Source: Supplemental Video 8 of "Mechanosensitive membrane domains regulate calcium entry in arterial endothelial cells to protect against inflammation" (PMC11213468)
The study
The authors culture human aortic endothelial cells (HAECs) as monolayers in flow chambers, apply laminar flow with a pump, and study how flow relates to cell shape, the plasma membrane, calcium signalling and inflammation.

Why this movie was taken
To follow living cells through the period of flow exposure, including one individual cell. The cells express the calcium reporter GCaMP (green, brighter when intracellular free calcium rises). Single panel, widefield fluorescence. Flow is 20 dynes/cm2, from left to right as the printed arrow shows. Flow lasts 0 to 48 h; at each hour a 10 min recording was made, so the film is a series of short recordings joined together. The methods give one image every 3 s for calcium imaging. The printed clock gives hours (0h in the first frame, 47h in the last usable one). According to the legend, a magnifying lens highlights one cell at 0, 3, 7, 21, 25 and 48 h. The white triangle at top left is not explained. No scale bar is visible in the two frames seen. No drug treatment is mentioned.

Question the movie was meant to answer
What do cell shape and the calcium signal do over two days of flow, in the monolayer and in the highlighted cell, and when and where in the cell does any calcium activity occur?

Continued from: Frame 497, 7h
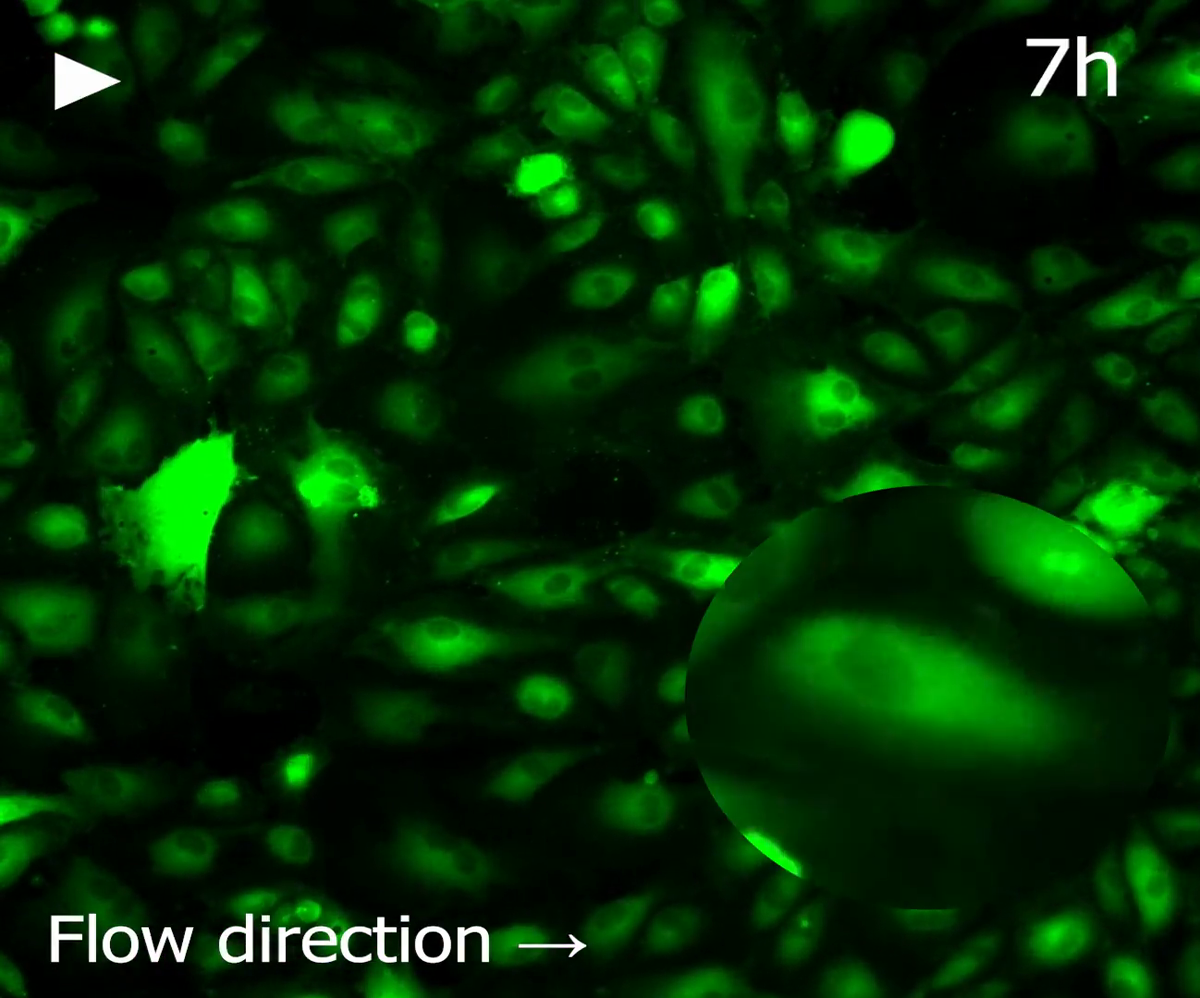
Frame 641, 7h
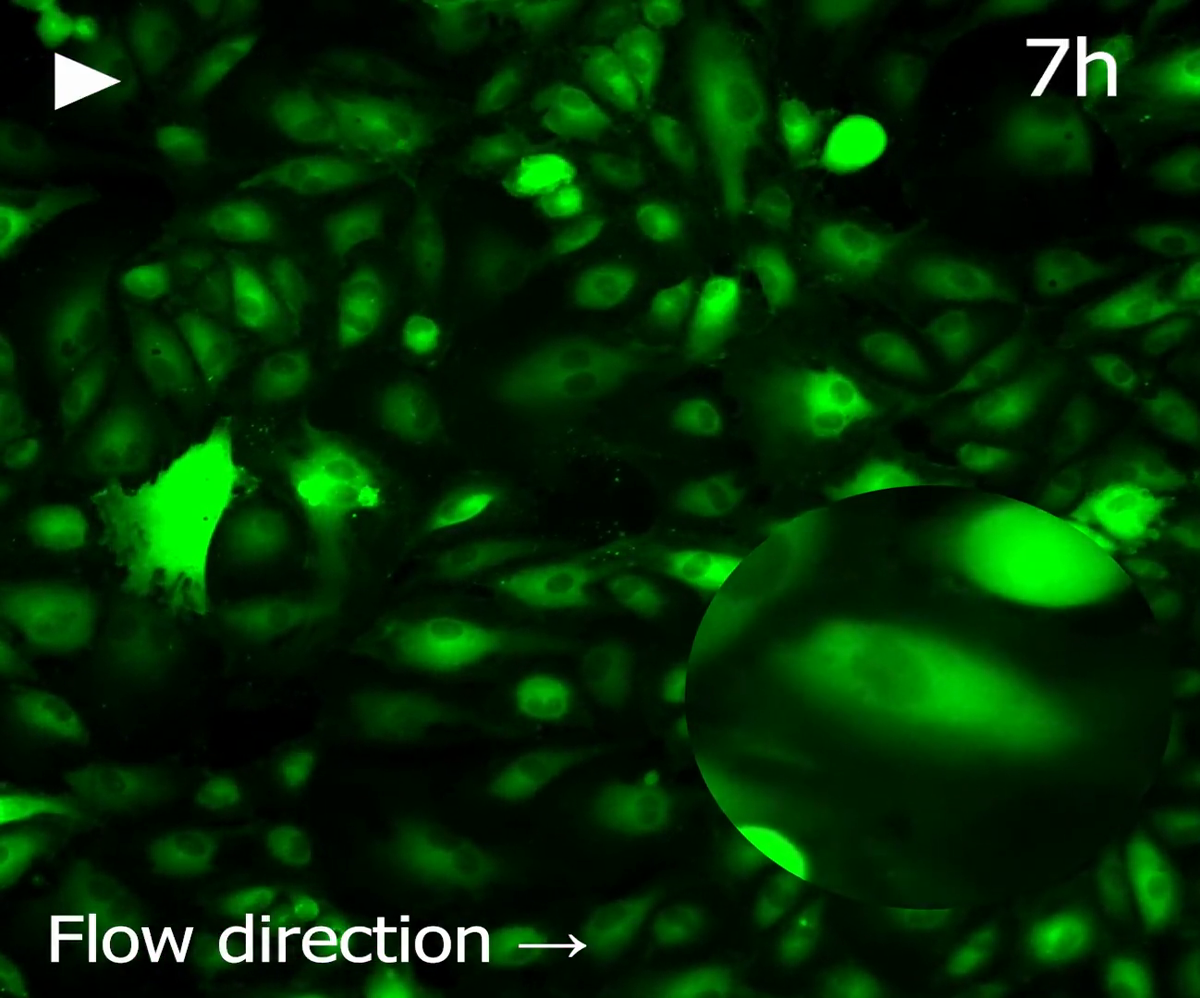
At 7 h the highlighted cell is calcium-quiet. It keeps its near-flow-aligned spindle, tapered downstream end and upstream nucleus, and neither end flashes in the sampled images, so the polarized surge at 3 h was not the start of obvious continuous firing. Its nuclear outline becomes a little clearer, more likely through small changes in thickness or focus than calcium.

Its neighbour on the downstream flank behaves differently: GCaMP rises steadily from a bright centre to fill the body as the cell becomes more compact. Such a slow rise suggests rounding and thickening, perhaps before mitosis, though sustained calcium elevation is possible. The highlighted cell does not follow it, so no spread between them is evident.

A saturated, ragged body low in the monolayer dims and shrinks together over a few minutes to a small, pale remnant. It does not recover its size, so this is not the end of a calcium transient. A contracting or dying cell losing its reporter, perhaps after calcium overload, fits better. The saturated cell narrows while extending finger-like processes along its upstream and lower margins, consistent with continued protrusion against flow.

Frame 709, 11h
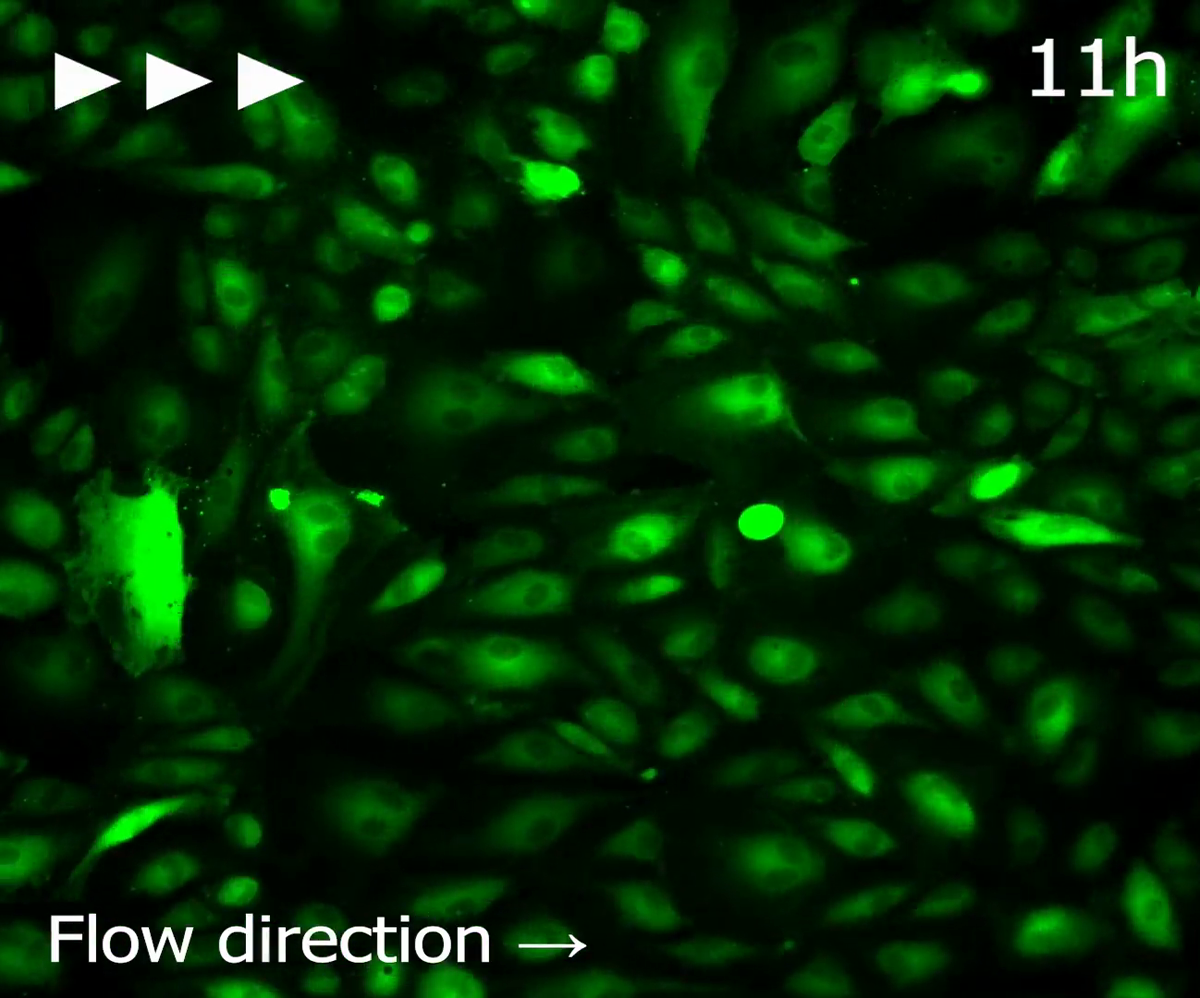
Cell division keeps remodelling the monolayer, while alignment advances slowly. By 8 h, the highlighted cell's bright downstream neighbour has become two adjacent, dimmer bodies, probably daughters; this supports mitotic rounding over sustained calcium elevation as the cause of its slow brightening. A bright doublet on the highlighted cell's other side also re-spreads as paired spindles, and a rounded mid-field cell at 9 h becomes a dimmer pair by 10 h. Another rounds up by 10 h and is slightly oval by 11 h, perhaps dividing too.

The highlighted cell shortens into a compact oval by 8 h, so its flow-aligned shape was not yet stable. Crowding or its own contraction might explain this; I cannot follow it securely afterward.

Mid-field spindles lie closer to the flow, but upper cells remain mixed. The saturated cell spreads a broad upstream fringe, yet its body stands across the flow. No propagating calcium wave appears, though brief transients could be missed between these widely spaced samples.

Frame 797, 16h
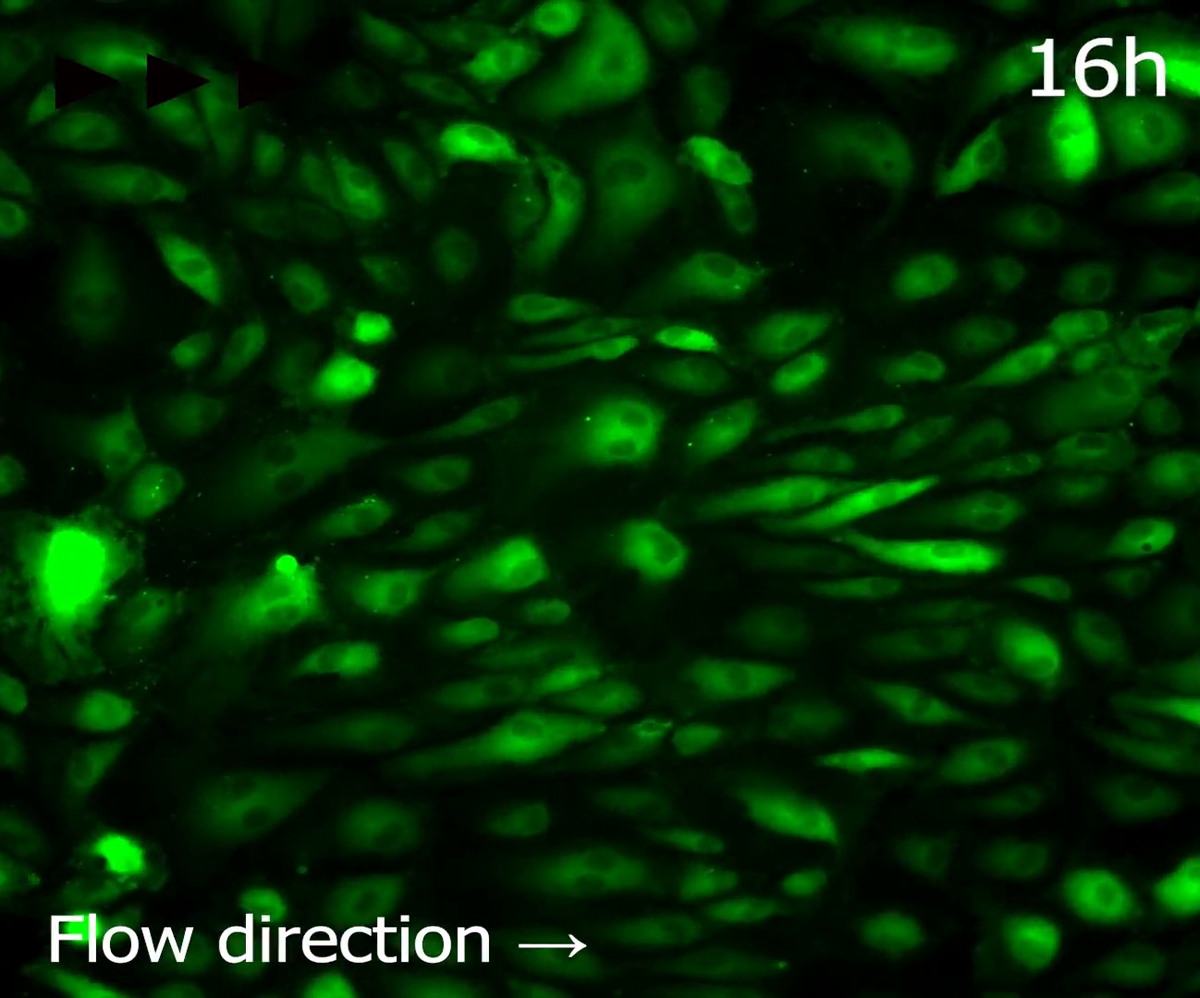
Alignment has accelerated, and it now comes with collective movement against the flow: by 16 h the middle of the monolayer holds bands of slender spindles lying close to the flow, though tilted slightly, while many upper cells remain rounded or oblique. Most cells now shift steadily upstream, by roughly a fifth of a cell length each hour, whereas in the first hours most went downstream. A few barely move, which suggests migration against flow rather than image drift alone. In other work, endothelial cells also polarize and migrate against strong shear (PMC4798962). Some carry their nucleus downstream and a broad, faint extension upstream, consistent with a front-rear axis pointing into the flow.

The cell just downstream of the saturated one swings its cross-flow tail upstream, then shortens it. The saturated cell moves upstream too and contracts to a compact body with a thin, ragged fringe.

The bright oval cell I thought might divide is gone by 12 h without an obvious daughter pair, so detachment is equally plausible. Near the upstream edge, a spindle rounds, then becomes a ragged bright core, perhaps dying. At 12 h one small cell in the upper layer brightens as a whole for a single sample and recovers, probably a calcium transient. The highlighted cell remains unidentified.

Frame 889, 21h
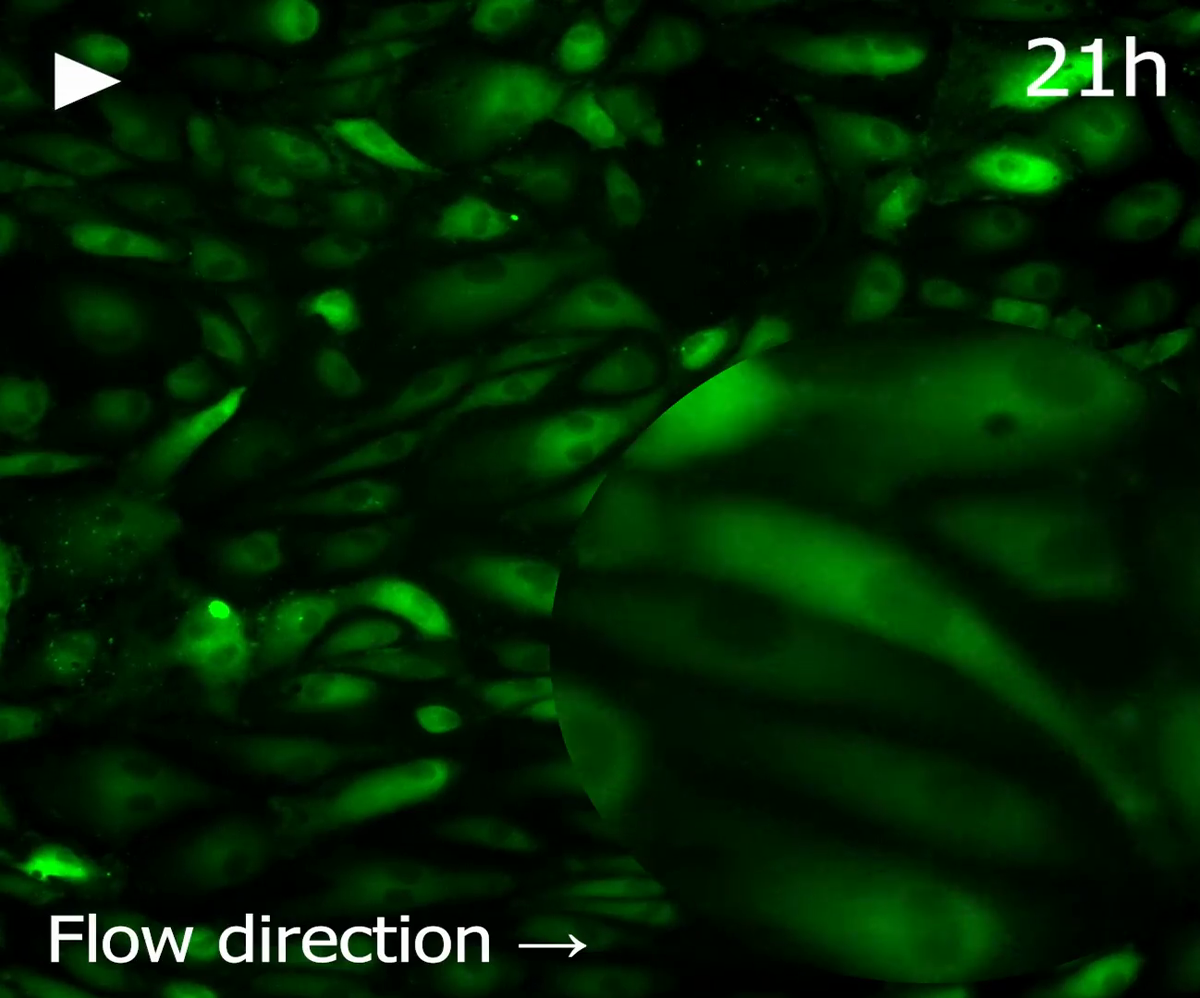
By 21 h the monolayer is reshaping cell by cell around a front-rear axis, with broad, dim upstream bodies and narrow or blunt downstream ends. One compact cell draws out into an oblique spindle with a bright downstream tip, and another bends around a smaller neighbour. Alignment is still incomplete.

The highlighted cell, which I cannot link securely to the one at 7 h, is now a long, curved spindle: a broad upstream end, a nucleus at the base of the tail and a thin downstream tail. That form fits protrusion against flow with a trailing rear. Early in the 21 h recording its tail tip doubles in brightness for a single sample and returns to baseline, with no change in its outline. This is probably a calcium rise confined to the downstream end, unlike the 3 h surge, which filled the broad upstream half.

Several nearby cells are brightest toward the downstream end. This lasts between samples, so it may reflect thick, contracted rears or sustained local calcium, but it is not a resolved transient.

The saturated cell leaves the field upstream. Most traceable cells shift upstream too, but by very different amounts, from none to twice the typical distance, so migration explains the movement better than image drift alone.

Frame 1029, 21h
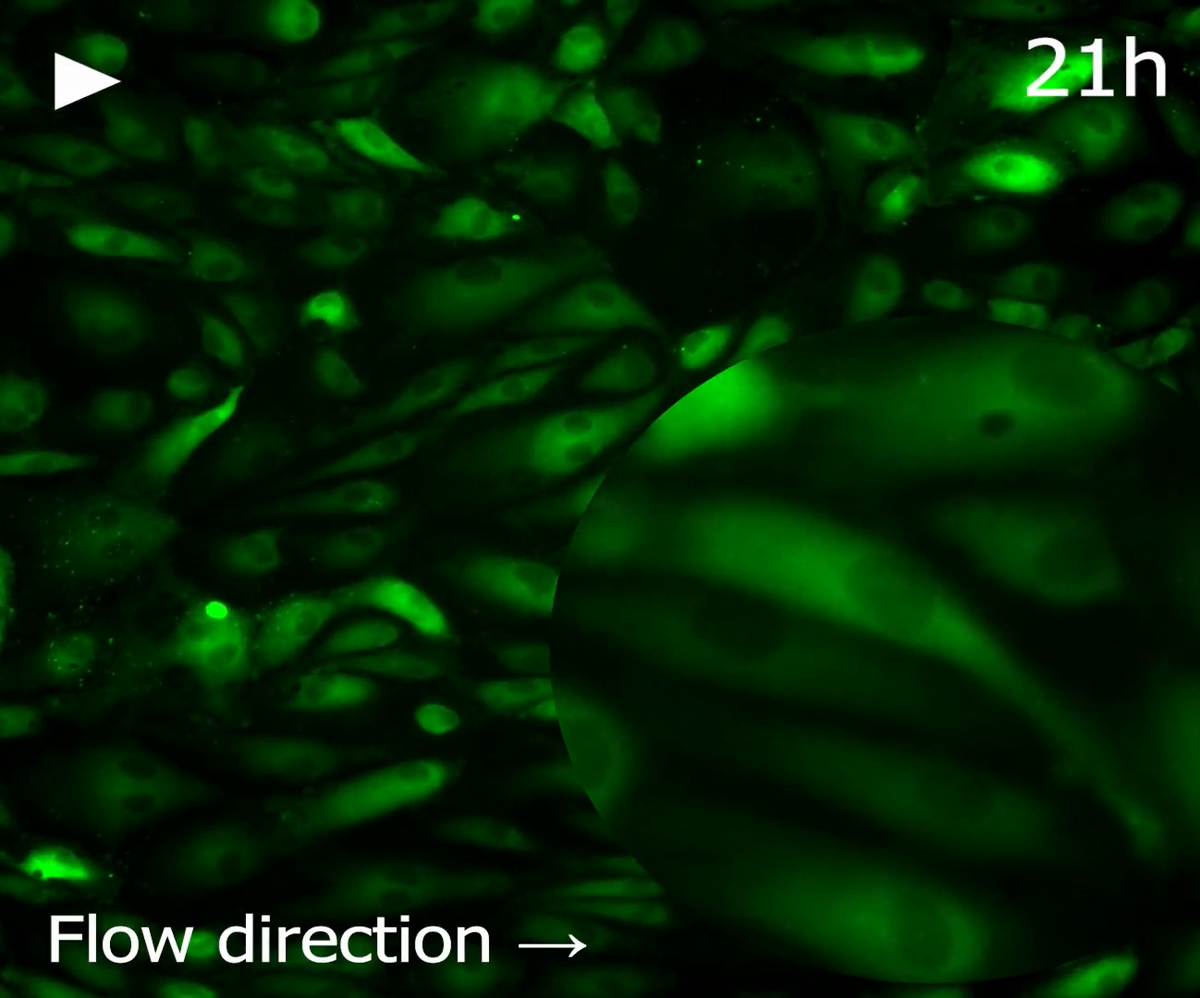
The highlighted cell repeatedly fires at its downstream end in this 21 h recording. Its tail tip brightens by about half early on and again near the end, each time at the same place and lasting only a few samples, while GCaMP in its body stays level. The body does not sharpen or blur in step, so tip movement or focus is an unlikely cause. These are best read as small calcium rises held in the tail, where pumps and the narrow process could keep them from spreading. Shear-evoked calcium can start at caveolae-rich parts of the cell edge and travel through the cell in other work (PMC6297820); here it stays at the tip, and the source is unseen.

The cell otherwise keeps a stable front-rear shape. Its nucleus is distinct, downstream of the broad cytoplasm, and three neighbours carry theirs downstream too. In other work, strong flow places the Golgi and centrosome upstream of the nucleus (PMC3798183), so this layout may reflect the same polarity.

A compact, unaligned cell in the upper layer instead brightens throughout its body for a single sample and recovers. Confinement to an end thus appears in the elongated cell and not in this one. Elsewhere, alignment and calcium hardly change over these minutes.

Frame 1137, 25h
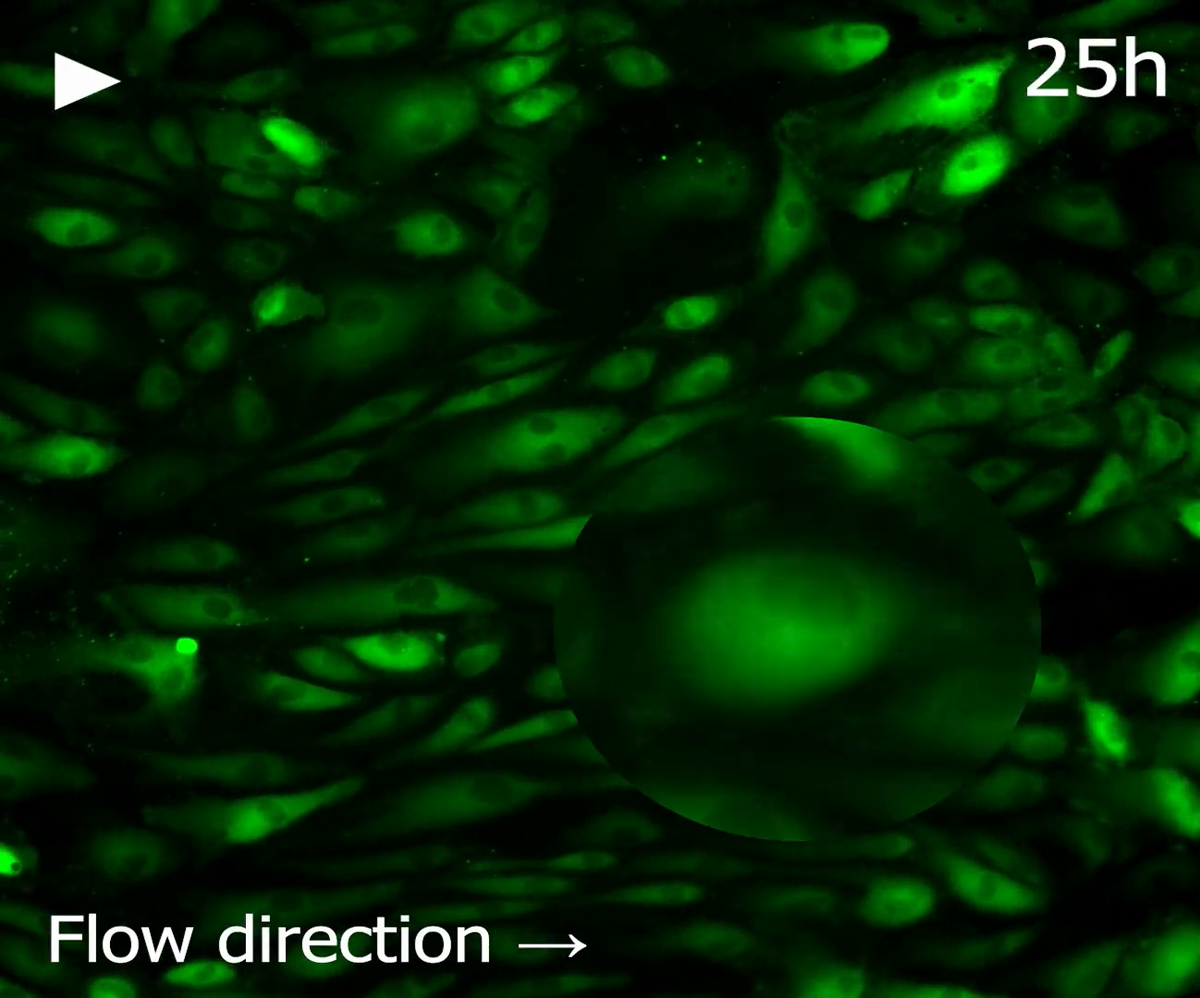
The highlighted cell loses its downstream tail while calcium keeps rising in that tail. At 22 h the tip is brightest in the first samples and then dims by about a third without moving, and at 24 h the last faint thread flares to saturation for one sample while the cell body stays level. By 25 h the thread is gone and the cell is a compact oval. This sequence fits detachment and actomyosin-driven retraction of a trailing rear, and local calcium could help trigger it, but that is a guess from one cell. A condensed tail end explains the lasting brightness of the tip, not the sudden flare. The oval's nucleus remains downstream of its brightest cytoplasm, so some polarity may survive.

Just before the lens returns at 25 h, a slender aligned spindle in the lower middle brightens only at its downstream end for one sample. End-confined calcium is therefore not special to the highlighted cell.

Alignment strengthens across the middle of the monolayer. Two bright cells just upstream lengthen and slim into near-parallel spindles, and the cell bent around its neighbour contracts, then re-spreads along the flow. A cell near the downstream edge rounds and brightens by 23 h, then becomes ragged and oblique. Many upper cells stay oval.

